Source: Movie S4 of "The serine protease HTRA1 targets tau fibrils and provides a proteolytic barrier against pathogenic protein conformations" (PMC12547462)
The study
The authors use purified proteins and live cultured cells to examine how HTRA1 and tau, soluble or fibrillar, interact.

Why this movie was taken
It is the control for Movie S3, in which active HTRA1 is added instead. Human SH-SY5Y neuroblastoma cells were given 150 nM DyLight 488-labelled tau seeds (sonicated recombinant fibrils) about 24 h before imaging, then PBS without HTRA1 on the microscope stage; the figure experiment describes about 20 min of imaging before the addition. Single panel: tau white, CellTracker whole-cell dye (CellTracker Orange according to the methods) cyan. Spinning disk confocal, 40x objective, 37 °C, medium with 1% serum. The methods give intervals of 5 min for the first 2 h, then 15 min. The printed clock runs from 00:00 to 29:30 h:min; the supplementary legend says 30 min, but the clock and the paper's text indicate about 30 h. No scale bar is visible in the frames supplied.

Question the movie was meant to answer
What happens over time to the level and distribution of the tau signal in cells that receive PBS only?

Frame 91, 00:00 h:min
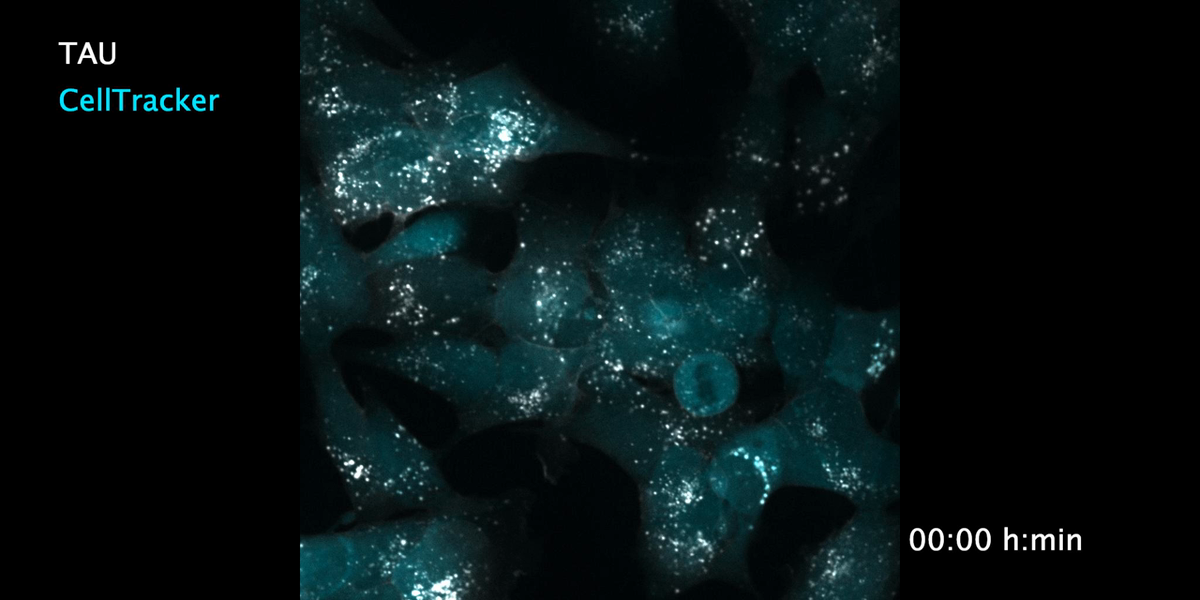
These SH-SY5Y neuroblastoma cells have spent about a day with sonicated tau fibrils and now carry a large load of them, seen as many discrete DyLight-tau puncta over most CellTracker-filled cell bodies. In other cell work, tau fibrils bind heparan sulfate proteoglycans at the surface, enter by endocytosis or macropinocytosis, and travel to late endosomes and lysosomes, where the packed fibril core resists proteases. The puncta here are probably mostly such compartments: many crowd into a cluster on one side of a cell, as endolysosomes do near the nucleus, while little signal is diffuse. Without a membrane or lysosome marker, seeds still stuck to the surface cannot be excluded.

Load differs widely between neighbours, from dense bright clusters to a few faint dots, suggesting uneven uptake or processing. The cells form a patchy, touching layer; one smooth, rounded cell with little tau may be in mitosis or detaching. A faint thread in a cell-free gap could be a cell process or stranded fibril material.

With PBS alone, the cells' own handling is tested: degradation, release, further uptake, vesicle fusion and dilution by division. The dye reports labelled material, not whether tau is intact or fibrillar, and bleaching could also lower it.

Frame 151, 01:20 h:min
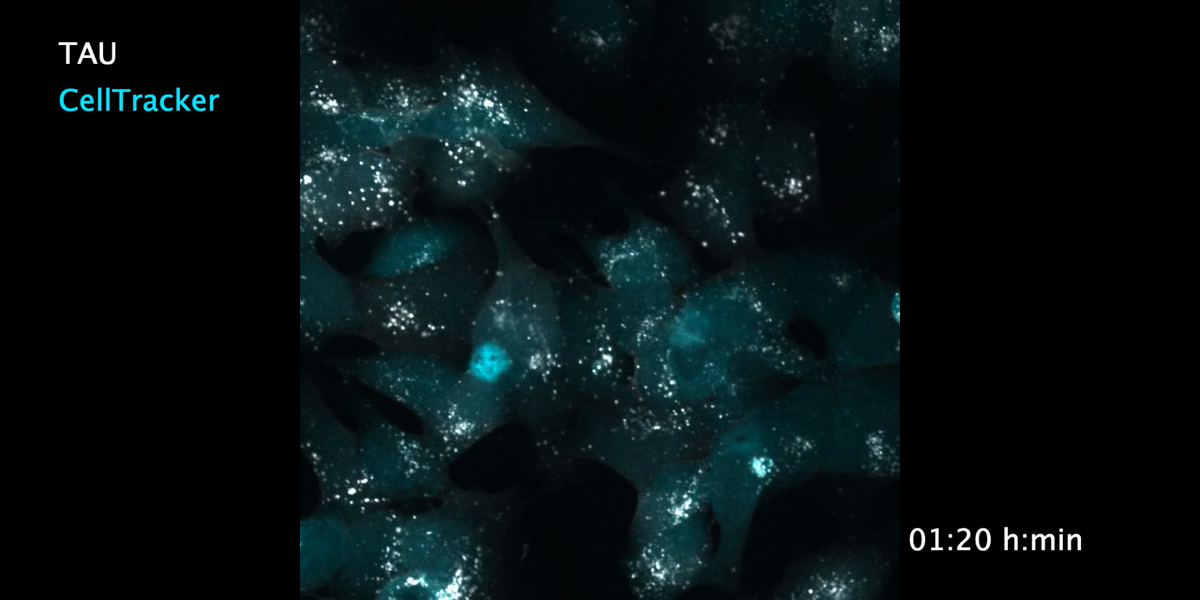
The rounded cell was in mitosis, not detaching: the dye-poor band across it, probably the chromosome plate, gives way to two touching daughters by 00:25, which flatten back into the layer over the next 40 minutes or so. Few tau puncta are visible in it, so this division shares out little visible cargo.

Elsewhere the cells keep their tau punctate and rearrange it without obvious loss. The crowded cluster in the heavily loaded group loosens as those cells shift and separate, while puncta in another cell gather into a tighter patch. Vesicles moving along microtubules, plus cell movement and focal changes, probably explain this; fusion cannot be resolved. An arc of tau- and CellTracker-rich spots also draws into one compact cluster, possibly endolysosomes gathering.

A compact, strongly CellTracker-positive body appears between 01:05 and 01:20, perhaps a dying cell fragment settling into focus. One such body does not show tau toxicity.

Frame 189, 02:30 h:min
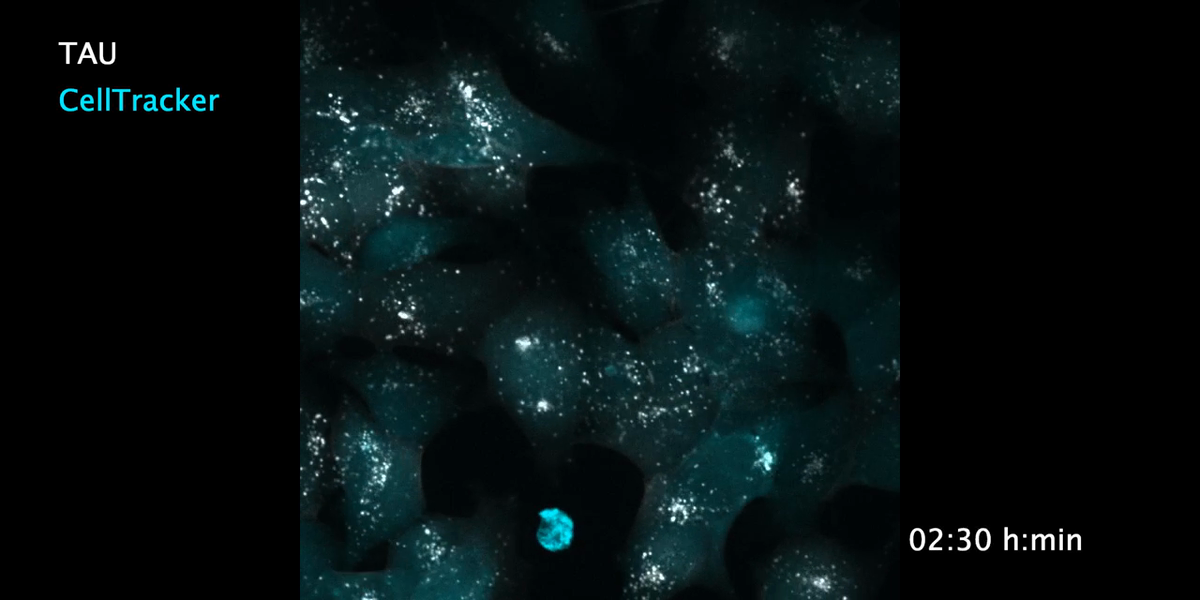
The cells keep their tau but pack it more tightly. In a central cell, two loose patches condense into compact clusters on opposite sides by 02:00 to 02:30, while the cell draws in its tapered upper end and rounds. Dynein probably carries endolysosomes toward microtubule-organising centres; with the rounding, the two clusters could mark separated centrosomes before mitosis, though vesicles gathered on both sides of an interphase nucleus would look similar. Several heavily loaded cells also show larger, sometimes elongated tau spots, consistent with fusion or unresolved crowding.

A neighbouring cell pulls its edge back around 01:35, widening the gap beside it, and its puncta compact with the shrinking body. This looks like ordinary motility, redistributing tau without evident clearance.

The CellTracker-rich body, probably the same one, reaches a cell-free gap by 01:25 and stays there. That abrupt move makes loose, drifting debris or a dead cell likely; it carries little visible tau.

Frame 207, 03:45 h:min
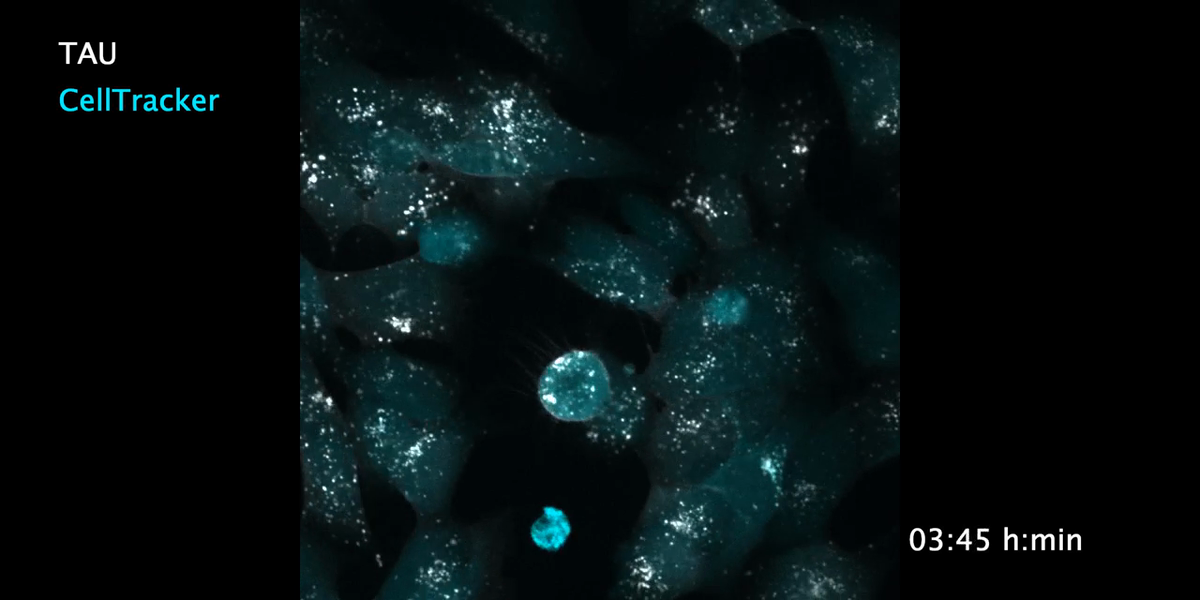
The central cell is probably entering mitosis, as suspected earlier, and it takes its tau load with it. Its two compact clusters loosen from about 03:00, its margins pull in by 03:15, and by 03:45 it is a smooth sphere trailing fine retraction fibres over the ground it vacated. In other cells, focal adhesions disassemble at mitotic entry while cortical actomyosin and osmotic pressure drive rounding; perinuclear vesicles often disperse as microtubules reorganise. That fits the puncta now scattered through this cell, many near its edge. No chromosome plate is clear yet; the lack of blebs argues against apoptosis. Its brighter tau and CellTracker probably reflect the same contents packed into a taller, compact body, rather than new uptake.

A lightly loaded spindle-shaped cell withdraws its tail and becomes compact between 03:30 and 03:45, perhaps migrating or starting to round. Elsewhere tau stays punctate, with clusters shifting but no consistent clearance.

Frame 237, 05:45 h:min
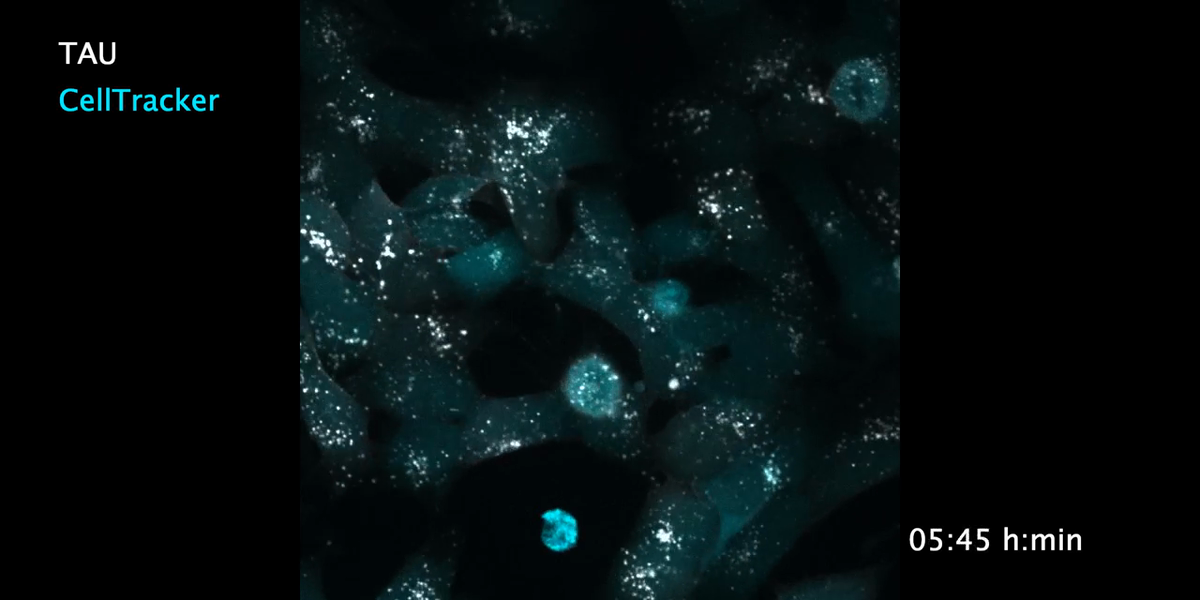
A tau-loaded cell in the left part of the layer passes through a rapid division and hands on its cargo instead of clearing it. It rounds on retraction fibres between 03:45 and 04:15, and by 04:30 cytokinesis has split it into two small round daughters, with most of the bright tau packed where they touch. By 04:45 they re-spread; one holds most of the cluster and the other fewer, dimmer puncta, so inheritance looks unequal in this plane. Endolysosomes are probably shared out by where they lie at cleavage, so division dilutes the load per cell without removing tau.

The central cell is still round after two hours with no visible cleavage. Its dye-poor interior around 04:00 to 04:15 fits condensed chromosomes, but later puncta fill it. A mitotic delay is plausible, though cause and outcome are unknown. Another cell near the upper right has stayed round since 04:45 and has a dye-poor centre by 05:45, so it is probably in mitosis too.

The lightly loaded cell that became compact earlier spreads again from about 05:00 without visible division, favouring motility. Tau stays punctate; across the field its punctate signal is about a sixth below the start, but CellTracker has also dimmed, so bleaching or focus could explain this as well as loss.

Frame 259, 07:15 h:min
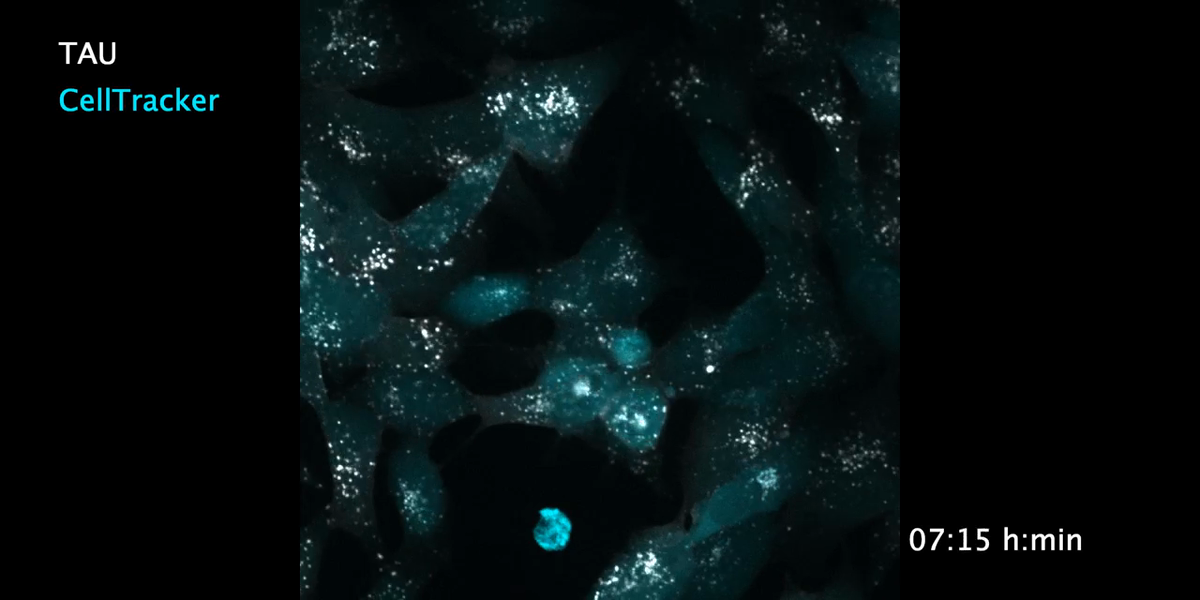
The central cell completes mitosis after roughly three hours rounded, so the suspected delay ends in division, not death. It is still a sphere at 06:45, and by 07:00 two apposed daughters sit in its place, both carrying tau. Within another 15 minutes they begin to flatten, and the scattered puncta gather into a compact bright cluster in each. Dynein probably pulls endolysosomes back toward each centrosome as interphase microtubules re-form. Inheritance looks more even here than in the earlier division.

The upper-right cell was also in mitosis. It is a sphere with a dye-poor centre until 06:00, two small round daughters with puncta in both by 06:15, and re-spreading by 06:30, so it was rounded for only about an hour and a half. Tau load, imaging stress or chance could explain why the central cell was slower.

The heavily loaded cell above holds puncta along its long tail until 06:30, then retracts the tail by 06:45, bringing them into its body. Detachment of its rear and actomyosin contraction probably drive this, while neighbours part and widen the gap. Tau is thus partitioned and repacked, without evident clearance.

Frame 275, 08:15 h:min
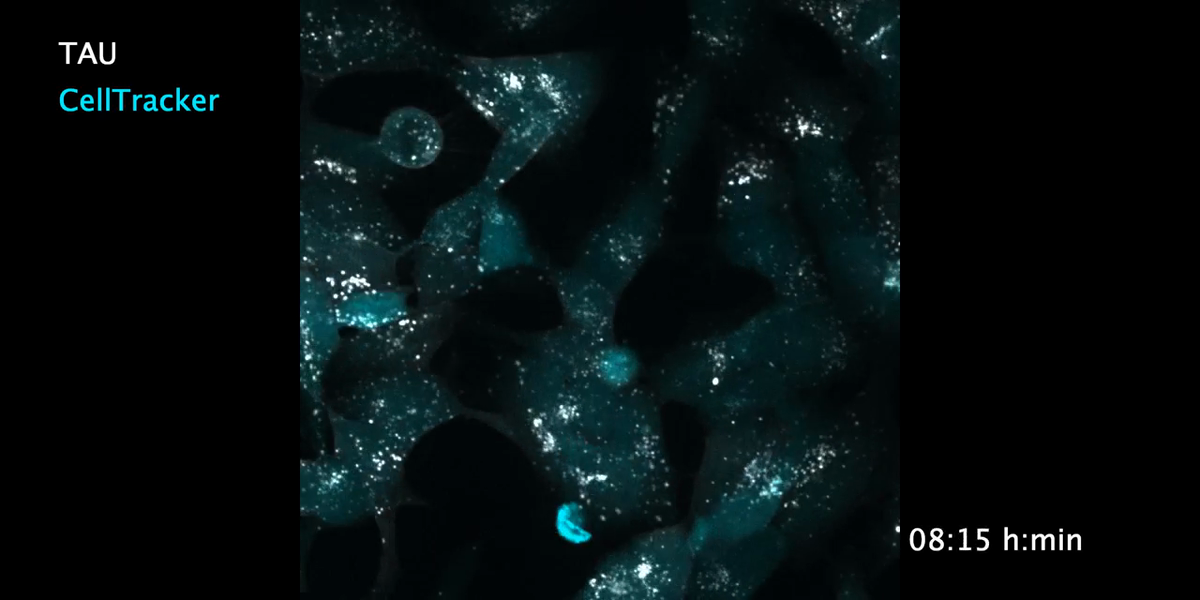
The central cell's daughters complete mitotic exit by re-spreading, and their cargo spreads with them. Each daughter's compact tau cluster loosens from 07:30. By 07:45 both cells are flat and the puncta lie scattered or in looser patches, some regrouping by 08:15. The tight perinuclear gathering noted earlier was therefore brief. As adhesions and interphase microtubules re-form, kinesin and dynein probably redistribute the endolysosomes. The dimmer look of the tau clusters fits thinner cells rather than degradation.

Another tau-bearing cell, in the gap beside the heavily loaded cell, rounds between 08:00 and 08:15 into a smooth sphere with fine fibres reaching outward and scattered puncta. This resembles the earlier mitotic roundings, though no chromosome plate is clear. To its lower left, a CellTracker-rich cell abruptly narrows and brightens, probably by contracting; its fate is open.

The CellTracker-rich body becomes a crescent as the spreading daughter reaches it, perhaps turned or deformed by contact; engulfment is not shown. Tau remains punctate across the layer, without clear net loss.

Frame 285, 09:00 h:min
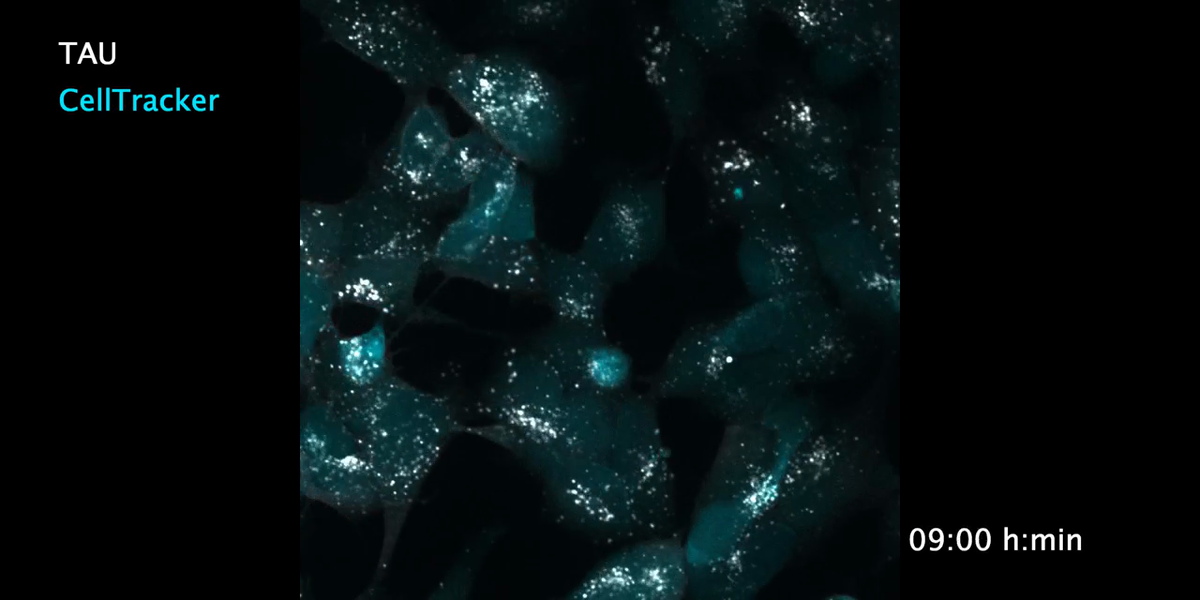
The round tau-bearing cell was indeed in mitosis, and it divides quickly. It is still a sphere with a dye-poor centre at 08:30, becomes two touching daughters by 08:45, and both are re-spreading by 09:00. Puncta scattered through the sphere regroup into a bright patch in each daughter, consistent with endolysosomes gathering as interphase microtubules re-form. This division took about an hour at most, so the three-hour mitosis earlier is not a general effect of carrying tau.

The heavily loaded cell pulls in its tapered end and becomes domed, with its tau intact; motility or early mitotic rounding would both fit. The contracted CellTracker-rich cell keeps shrinking and pulls off its neighbour, opening a gap. Its puncta crowd together, so its brighter tau is probably packing, and its fate remains open.

The CellTracker-rich crescent turns lobed, then is gone from its place by 08:45, favouring loose debris over engulfment. Tau remains punctate, without clear net loss.

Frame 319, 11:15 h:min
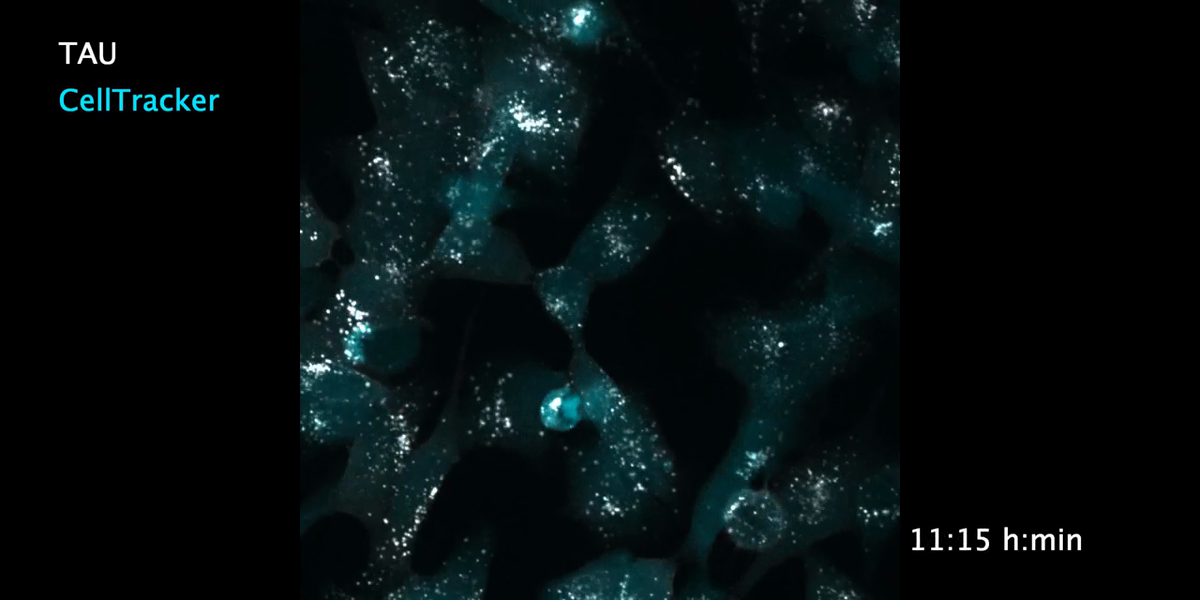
Two tau-loaded cells now look as if they are dying, while the rest of the layer retains punctate tau. The contracted CellTracker-rich cell shrinks to a small, intense body with dye-poor holes at 09:45 to 10:00. By 10:15 its peak CellTracker signal has dropped by almost half, and a bright, tau-bearing remnant sits beside a smooth, faintly dyed swelling. Apoptotic shrinkage followed by membrane failure and dye leakage would fit, but no death marker confirms it. Large tau puncta stay clustered there, so the cell loses its soluble dye without visibly clearing its tau.

Near the centre, a cell with a bright tau patch contracts between 09:30 and 09:45 against an already compact body. It lies where the slowly dividing cell's daughters had spread, so it may be one of them. By 10:30 a sphere with dense lobes remains, perhaps an apoptotic cell held or being engulfed by its neighbour.

The heavily loaded cell flattens again without visible division, favouring motility. At lower right, a flat tau-bearing cell rounds between 10:45 and 11:00 into a dim sphere with peripheral puncta, which fits mitotic entry. Cell-free gaps widen as cells retract and thin.

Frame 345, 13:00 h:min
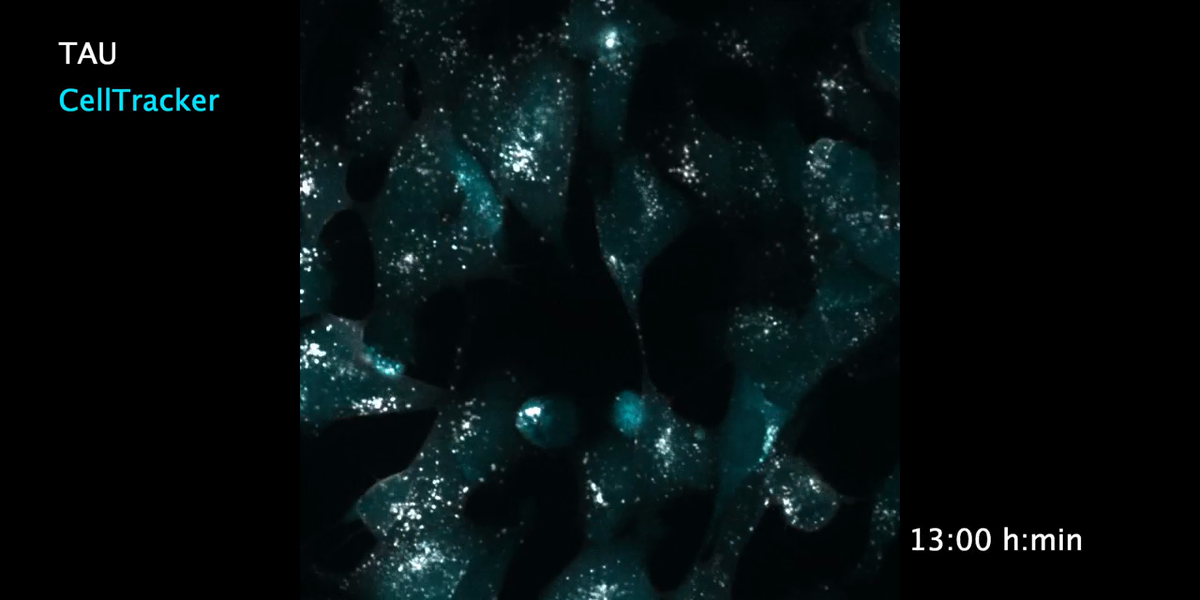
The suspected dying cell near the centre now balloons, which strengthens the death reading. Its bright sphere persists to 12:15, while a compact dyed body separates beside it. By 12:45 a larger, dimmer swelling extends from a tau-rich cap, as in the earlier contracted cell. Late apoptosis with membrane failure (secondary necrosis) is likely. That cell's own swelling fades by 12:45, but its fragment keeps its puncta against a neighbour, so labelled tau outlasts cell collapse here; whether the neighbour takes it up is unclear.

The lower-right sphere re-spreads by 12:15 beside its right-hand neighbour, arguing against lethal swelling. By 12:30 a new sphere with scattered and peripheral puncta stands on that ground, either the same cell or the neighbour entering mitosis, and an elongated tau-bearing cell lies to its lower left. The sphere lengthens and becomes lobed by 13:00, as a dividing cell would.

The bridging cells in the middle pull apart. The CellTracker-rich cell withdraws and narrows, while the hourglass-shaped cell retracts upward by 13:00, leaving a thin tether with a few tau spots. Actomyosin contraction and adhesion loss probably enlarge the gap. Living cells still hold punctate tau without clear net loss.

